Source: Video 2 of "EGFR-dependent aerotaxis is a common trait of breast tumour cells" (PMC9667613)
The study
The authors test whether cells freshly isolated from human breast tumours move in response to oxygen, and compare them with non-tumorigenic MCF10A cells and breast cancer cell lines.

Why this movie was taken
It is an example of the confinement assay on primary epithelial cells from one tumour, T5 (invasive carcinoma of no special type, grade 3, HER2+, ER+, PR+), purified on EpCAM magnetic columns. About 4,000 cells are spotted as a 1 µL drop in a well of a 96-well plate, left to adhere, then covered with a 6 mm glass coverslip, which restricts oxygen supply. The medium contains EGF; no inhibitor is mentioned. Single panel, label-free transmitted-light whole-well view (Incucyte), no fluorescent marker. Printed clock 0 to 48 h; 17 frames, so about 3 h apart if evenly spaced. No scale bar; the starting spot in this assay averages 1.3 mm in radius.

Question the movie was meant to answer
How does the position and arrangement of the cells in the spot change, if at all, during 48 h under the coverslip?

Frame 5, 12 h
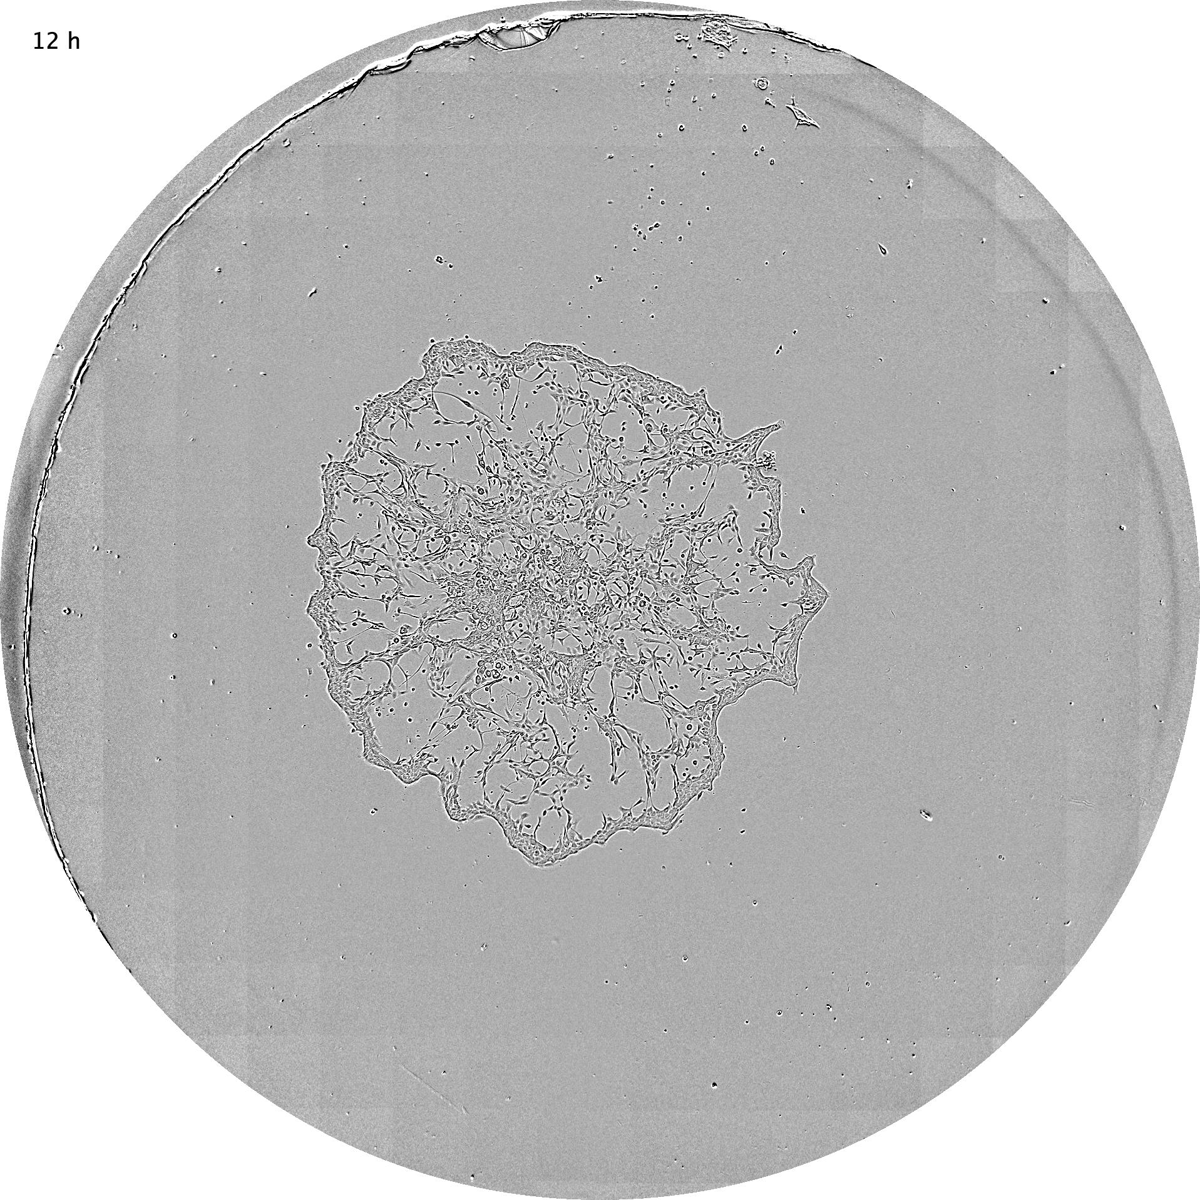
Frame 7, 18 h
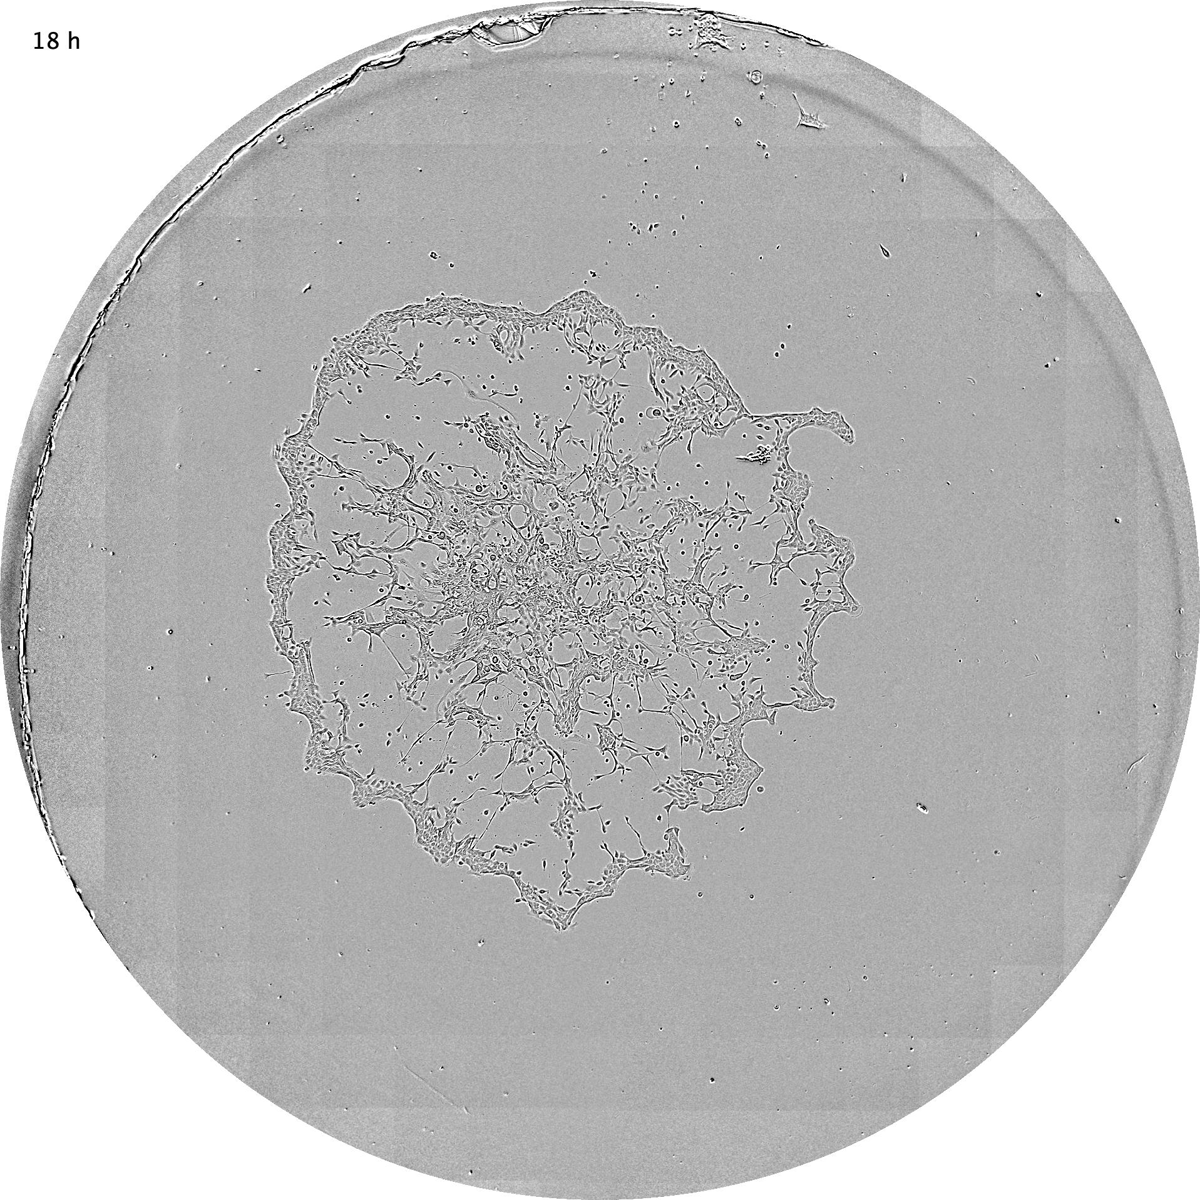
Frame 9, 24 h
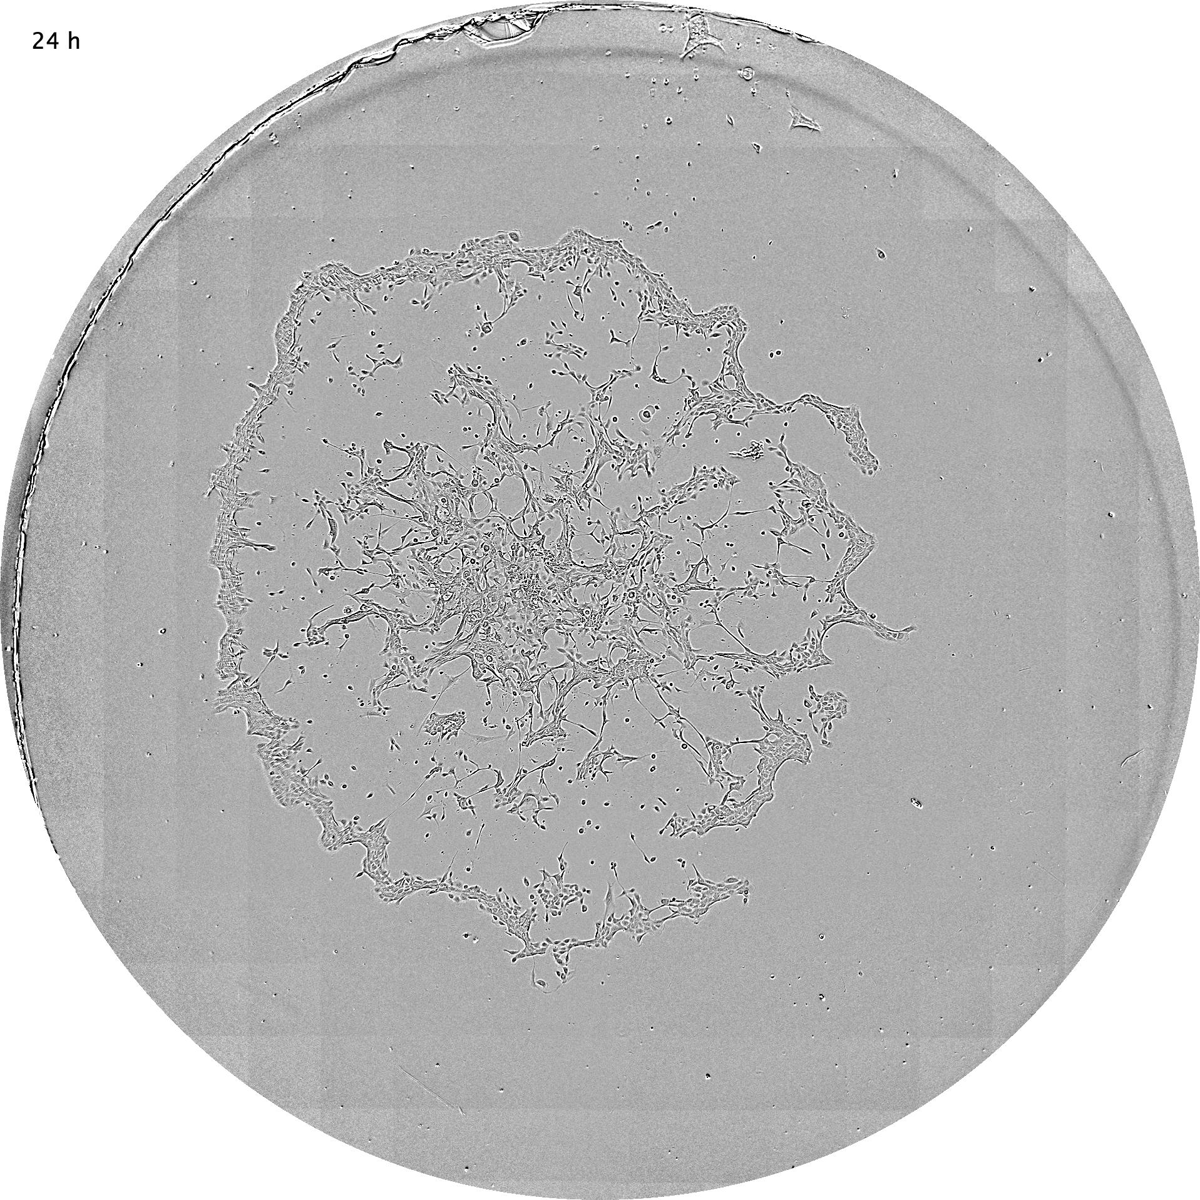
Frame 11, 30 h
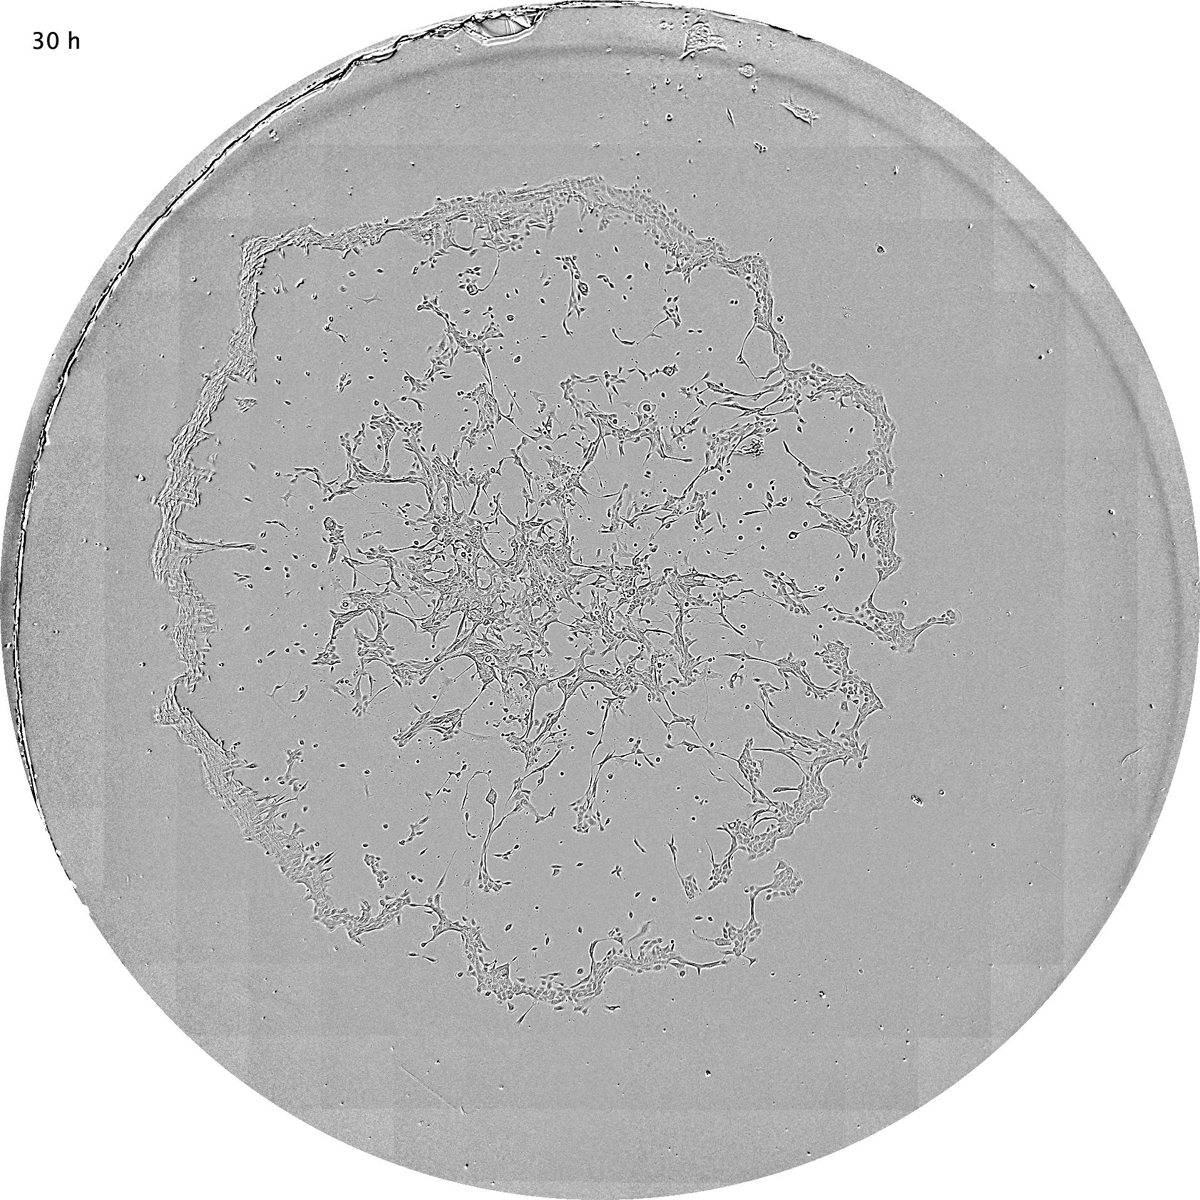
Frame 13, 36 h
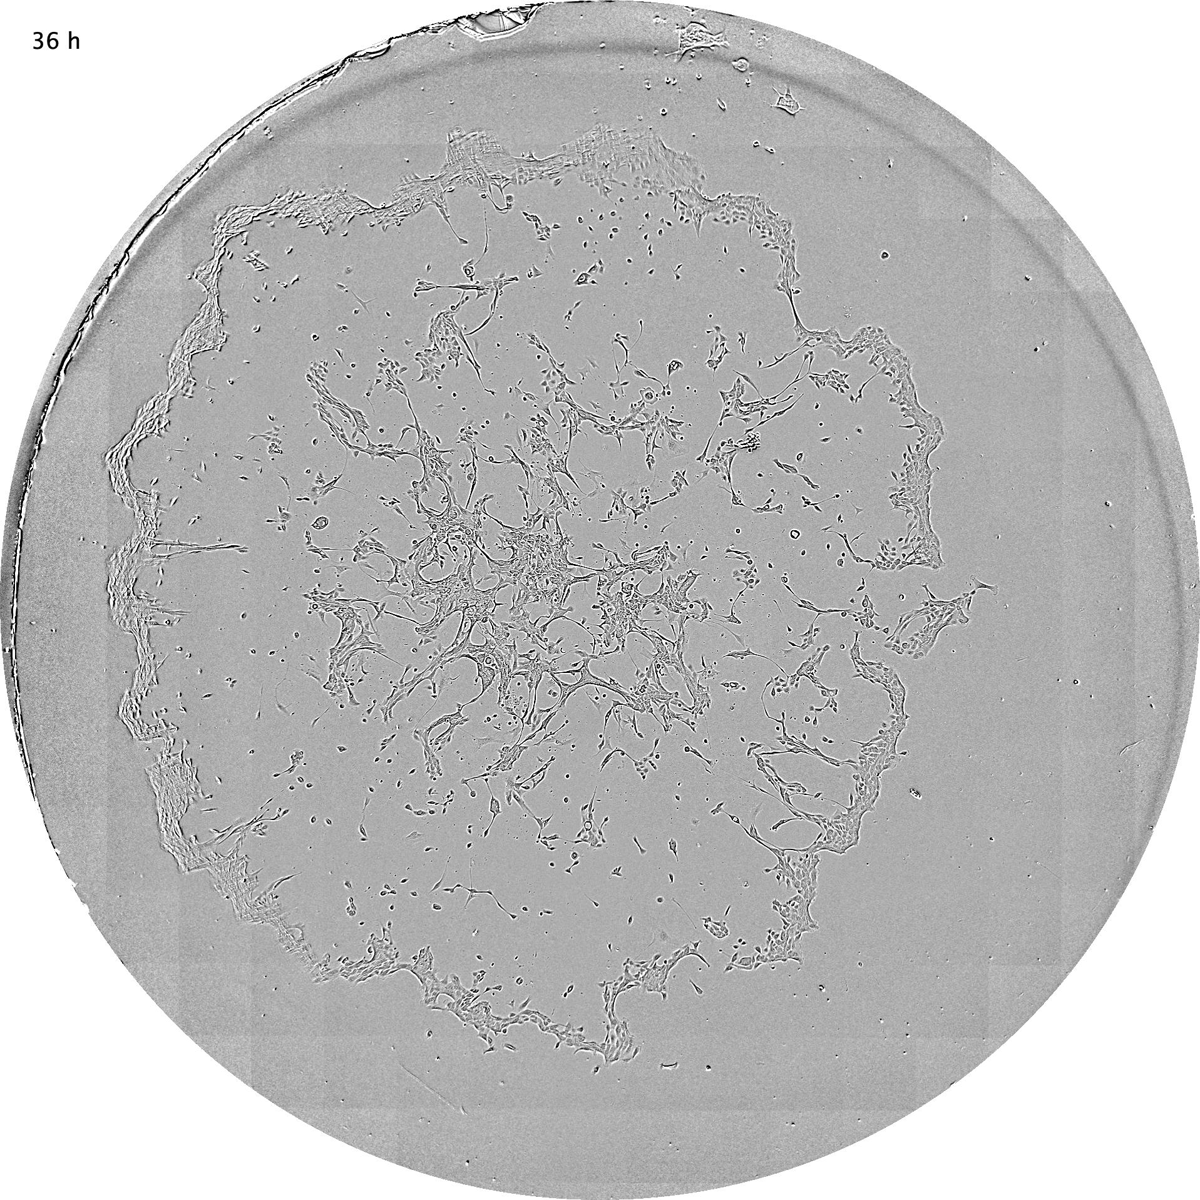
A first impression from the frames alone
The ring first fails where it meets a small obstacle, and a lasting notch stays nearby. Frames: the front reaches the stationary aggregate around 9-12 h. A multicellular finger forms beside it at 12-15 h, and the ring is open close to it at 18 h. Slow, repeatedly breaking segments follow on this flank. A notch further out in roughly the same sector persists and hardly advances from about 36 to 45 h while neighbours move on. The notes treat the contact and the opening separately. Inference: a local obstacle may split the band and leave a defect that long outlasts the contact, because each fragment has less traction or consumes less oxygen.

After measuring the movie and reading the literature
Ring tears first far from the obstacle
In one well, a spreading ring of breast tumour cells first tore far from a small clump in its path, and the lasting dent near the clump lies in a direction where the edge was already dented before the cells reached it.

What cannot be tested comes first. There is one clump in one well; neither other movie opened has a comparable clump (0 of 2), and no movie measures force or oxygen. Whether touching an obstacle affects a ring therefore stays untested. What can be tested is whether the ring failed there first and whether the notch began with contact.

Part of the description holds. The front reaches the clump at 9-12 h. A multicellular finger starts beside it at 9 h and grows about twice as fast as the mean front until 15 h. A concave corner beside the finger lasts to 48 h, advancing at a little over half the mean rate between 36 and 45 h.

The central claims fail. The one opening found at 18 h is at the lower right, about 370 px from the clump, with two plain free ends. By eye a strand still crosses the clump at 18-21 h; the band there is open at 24 h, fused by 30 h and continuous by 33 h. The automatic detector did not list that 24 h opening, so at the clump I rely on direct viewing. The flank is not slow: 329 to 510 px between 21 and 45 h, against 324 to 512 px for the whole ring.

The notch direction predates contact. After drift correction a front minimum lies at 40-43 degrees in 3 of 3 pre-contact frames, 0, 3 and 6 h; a random direction would do so in 2-4% of cases. The clump sits at 26 degrees.

Several measurements speak against a simple story of inheritance. The dent is shallow at 6 h and deepens after the finger grows. At 9-18 h the automatic minimum wanders to 58-73 degrees, so continuity rests on the eye. Only 1 of 2 lasting dents in T5 and 0 of 2 in T7 match a 6 h dent, and whole-front shape memory is weak. The single inherited dent is the one near the clump. A mixed account, in which contact starts a finger that deepens an existing dent, therefore keeps about 28%.

T7 is open at 12 h without such a clump and MCF10A rings also fragment, so breaks need no obstacle.

The paper plots radial spreading and tracks; I found nothing on debris or notches in the text read or in Figs 1 and 3 and Sup Figs 2, 3a, 4a and 6a, which show dented rings without comment. The nearest opened work models growth of edge perturbations (PMC6304124). What is left is a single-event lead, scored low.

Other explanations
(a) The aggregate first splits the ring and creates the notch, as proposed: about 7%. For: proximity and timing of the finger. Against: the first opening is about 370 px away and the local one follows at 24 h; notch direction predates contact.
(b) Mixed: contact triggers the finger, which deepens the existing dent: about 28%. For: finger starts beside the aggregate and runs about twice as fast as the mean front; the dent, shallow at 6 h, deepens afterwards; of 2 lasting T5 dents the only inherited one is the one by the aggregate. Against: n=1; finger-like projections occur in T7 without a clump; the other lasting T5 dent (342 deg) has no aggregate. A local effect cannot be excluded.
(c) Uneven oxygen from the off-centre coverslip edge: about 4%. For: the upper-left front reaches that edge first. Against: a narrow corner lags while both sides advance. Oxygen was not measured in this well.
(d) Drift or stitching artefact: about 1%. Drift was corrected and the structures span many cells.

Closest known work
Nearest opened: PMC6304124 (keyword passages), a model in which small edge perturbations of an expanding active tissue droplet grow into fingers. Same: irregularities of a spreading front can grow. Differs: no oxygen-driven ring, debris or tearing.
PMC4831833 (keyword passages): starting geometry affects MCF7 and MDCK edge speed. Differs: the slow edges there are sharply convex, so it does not explain a lagging concave notch.
PMC6208388 (keyword passages): same group's aerotaxis assay in mammary cells; no obstacle or ring-break analysis in the passages seen.
PMC8378850 (keyword passages): Dictyostelium aerotactic ring with models; no obstacle test in the passages seen.
PMC7066204 (keyword passages): robustness of self-generated gradients to attractant level and cell number; no obstacle in the passages seen.
LEFT AS NEW: only an untested lead, n=1, that touching a clump may start a finger that deepens a dent.

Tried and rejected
A general rule that lasting dents are inherited from the early edge: rejected as a rule, 1 of 2 in T5 and 0 of 2 in T7 at 4 deg tolerance; at 8 deg 1 of 2 and 1 of 3. The first front map picked up debris near 70-80 deg and coverslip-edge cells after 39 h; those values were set aside and the map redone to 36 h with changed filtering. One of the debris tracks wandered and was not used. MCF10A front radii jump in some frames, so that movie is used only by eye. The opening detector finds the large visible opening at 24-27 h at the lower right, but did not list the opening beside the aggregate seen by eye at 24 h, because its two overlapping free ends are reported inside larger regions or not at all; its silence at the aggregate is therefore weak, and the claim that the band there is closed at 18-21 h rests on direct viewing.

